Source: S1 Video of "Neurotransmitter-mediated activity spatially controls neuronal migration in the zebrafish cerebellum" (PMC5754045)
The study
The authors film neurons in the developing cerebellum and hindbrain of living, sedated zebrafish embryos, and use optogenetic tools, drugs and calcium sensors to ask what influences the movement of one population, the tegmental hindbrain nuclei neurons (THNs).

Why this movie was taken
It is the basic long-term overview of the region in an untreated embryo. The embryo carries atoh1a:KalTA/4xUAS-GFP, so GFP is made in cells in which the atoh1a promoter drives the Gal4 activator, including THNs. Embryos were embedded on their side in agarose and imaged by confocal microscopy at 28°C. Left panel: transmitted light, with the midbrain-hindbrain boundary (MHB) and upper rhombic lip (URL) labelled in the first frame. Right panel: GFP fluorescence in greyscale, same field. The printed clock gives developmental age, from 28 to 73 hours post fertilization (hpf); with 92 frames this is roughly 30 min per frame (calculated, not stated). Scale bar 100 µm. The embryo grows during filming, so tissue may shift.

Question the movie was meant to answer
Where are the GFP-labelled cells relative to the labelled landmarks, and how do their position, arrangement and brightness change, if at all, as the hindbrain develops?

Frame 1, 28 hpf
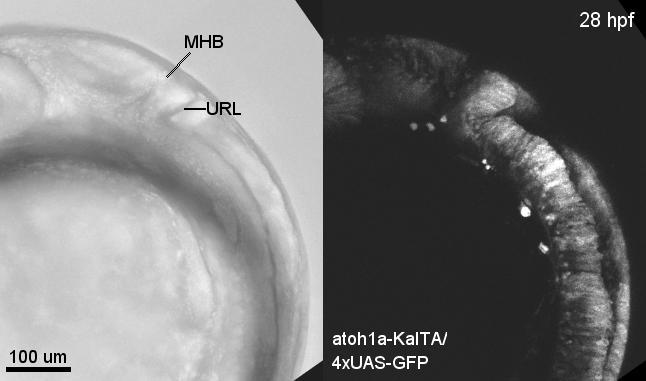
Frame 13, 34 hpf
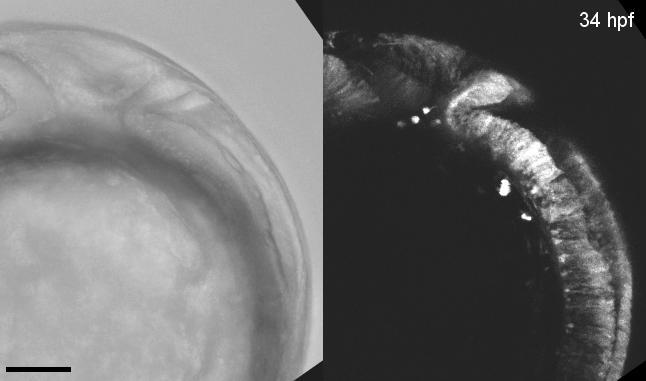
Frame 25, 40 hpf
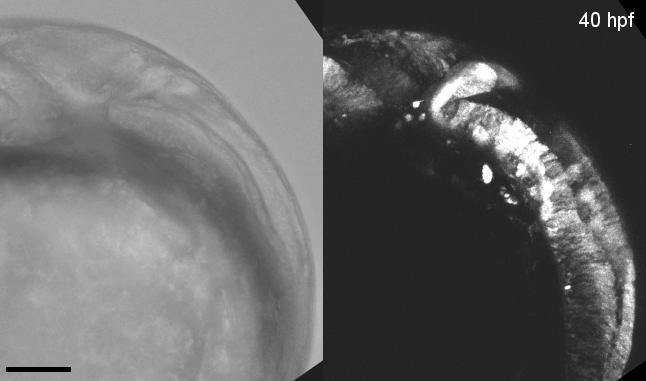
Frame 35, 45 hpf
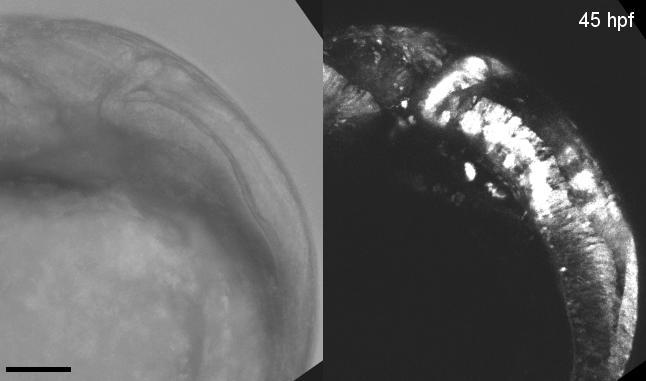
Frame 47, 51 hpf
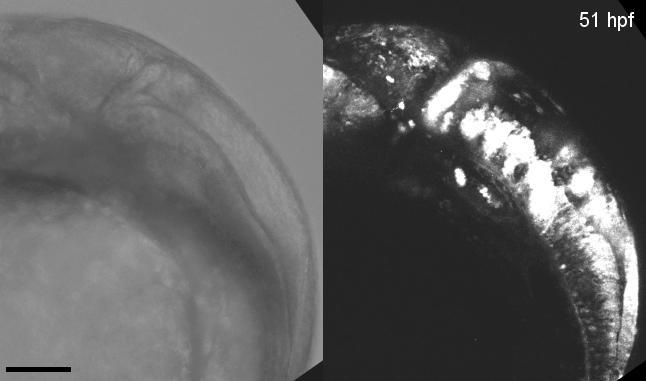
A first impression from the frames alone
The labelled band first appears at the ventral end and extends dorsally, opposite to a simple front advancing from the lip. Seen: a thin bright rim appears just above the bend from about 30 hpf, reaches about halfway up the lobe by 34 hpf, and becomes a thick band by 40 hpf. No bright front leaves the lip beforehand. Established: THNs leave the lip, travel to the MHB and turn ventrally, and a few are already on the route before filming. Inference: sparse, fast or weakly labelled cells could travel unseen and pile up from the destination backward. GFP could also mature only late in the journey, or local cells or endfeet could brighten in place. If filling starts at the destination, stopping and packing shape the cluster as much as travel does.

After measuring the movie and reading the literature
Migrating brainstem neurons fill their route from below
In three filmed zebrafish embryos, a layer of labelled neurons on the front face of the young cerebellum became bright first near its lower end and then extended upward, probably because later arrivals gather behind cells that were already there.

Tegmental hindbrain neurons leave the upper rhombic lip, cross the cerebellar primordium to the midbrain-hindbrain boundary and descend along it. The first reader saw the bright layer on that boundary appear low and extend upward.

The test that would settle the cause, arrival time of single cells against final position, cannot be run on these movies. The order itself is partly confirmed. In S1, the level just above the bend passes 1.35 times its starting brightness at 32 hpf, and three levels above follow up to about 36.5 hpf. A fixed-rise threshold agrees over the lower two-thirds, but the bend lags, the upper third brightens on its own schedule and a lower threshold weakens the order. Synthetic fronts show that the fixed-rise test would have reported a bright lip-first front correctly, but would miss a faint one. Early on, the rim is continuous with a tongue from the lower margin of the labelled lobe.

The order appears in 3 of 3 scorable embryos: S1 and two drug-treated ones in S15. The S15 control is the S1 embryo again, so there is no independent untreated repeat.

In the one S7 control embryo, cells already line the whole route and a ventral cluster exists at the first frame; the chain then fills upward. All 8 marked cells across the four S7 panels end more ventral. A companion paper finds some of these cells at the boundary by 24 hpf. The dense band therefore probably climbs because later arrivals collect behind earlier ones. Cells travelling 'unseen' is partly a matter of resolution.

Two results limit this. All 8 marked cells also moved less in the second half, so shared tissue drift may mimic slowing. And CNQX weakens ventral slowing in the paper's own data, yet the CNQX embryo still fills ventral-first. Slowing alone is thus unlikely to set the order; early arrival and stopping may.

A gradient of entry remains open. At published speeds, cells leaving the dorsal lip at 24 hpf would struggle to reach the low rim by 32 hpf (inference), and the paper says some cells arrive more ventrally. Matching retreat of the lobe was seen in only 1 of 3 embryos. GFP build-up is untested.

Fig 1B marks the emerging ventral cluster at 36 hpf, but nothing examined in the paper plots filling direction. The nearest opened paper reports later-born neurons piling up on first-born ones in the lower rhombic lip; in chick, position follows birth window. This is a new case of a known kind, of modest interest. The original papers on these neurons were not read.

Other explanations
1. Graded entry: early cells reach the MHB directly at ventral levels, later ones more dorsally. 0.2 as main cause; 0.45 as contributor. For: the rim starts at the end of a tongue from the lobe's ventral margin; the paper says some THNs reach the MHB more ventrally and Fig 7A draws the lip along the posterior side; about 60 µm at 4-7 µm/h takes 9-15 h, hard to fit between 24 hpf and a rim at 31-32 hpf (inference). Against: lobe recession follows the band in 1 of 3 embryos only (CNQX rho 0.90, both trending with time; hexamethonium -0.10; S1 0.34).
2. Late GFP build-up in older cells. 0.1 as main cause; 0.3 as contributor. Untested. For: label brightens widely. Against: progenitors already carry GFP, and uniform gain gives the opposite +45 order.
3. Endfeet or resident cells brightening in place. 0.05. Against: S2 and S7 show motile cell bodies on the wall. Not excluded at 28-31 hpf in S1.
4. Focus, rotation, growth or saturation artefact. 0.03 as whole cause. Against: deep tissue at u below 0.8 does not rise by 45, early timings precede clipping, and 2 of 2 other embryos repeat the order. Single-plane rotation was not excluded.
5. Simple front from the lip. 0.02 for a bright front, which the detector would have reported. A faint or sparse stream is not excluded and is indeed seen in S7.

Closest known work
Nearest: PMC6996848 (opened, passages). Zebrafish lower rhombic lip, atoh1a:GFP: first-born neurons settle medio-ventrally, later-born ones 'follow the same trajectory, pile up with them and settle more laterally'. Same logic; different lip and axis. Left as new: the timing and direction of filling along the MHB for upper-lip neurons, in 3 embryos.
PMC5754045 (opened): same cells and embryo; ventral slowing and an early ventral cluster shown, filling direction not plotted.
PMC6132429 (opened, passages): a few phase 2 THNs at the MHB at 24 hpf; tracks under 28 hpf with glycine are 58 dorsal and 170 ventral. No filling order.
PMC3929244 (opened, passages): chick rhombomere 1 lip; dorsoventral position goes with birth window. Fate mapping, not live filling.
PMC1820780, PMC7886330 (search openings only): sequential lip derivatives in mouse.
Original THN papers cited as [4], [29], [30] did not appear in searches and were not read; they may describe the order.

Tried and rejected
Automatic contour tracing failed. A half-maximum edge tracker followed haze at u above 0.45 and was dropped. Ratio to the dorsal-lobe core at 1.1 gave no clean order. The +30 threshold weakened the order. S6 colour masks, meant as a visible lip-first control, were too mosaic and were replaced by synthetic fronts. The S15 control is not a repeat. Braking at the chain top was dropped after all 8 marked cells slowed together. Lobe recession failed in hexamethonium and was weak in S1. Not possible here: single-cell arrival times, fast reporter, photoconversion, z-stacks of S1.

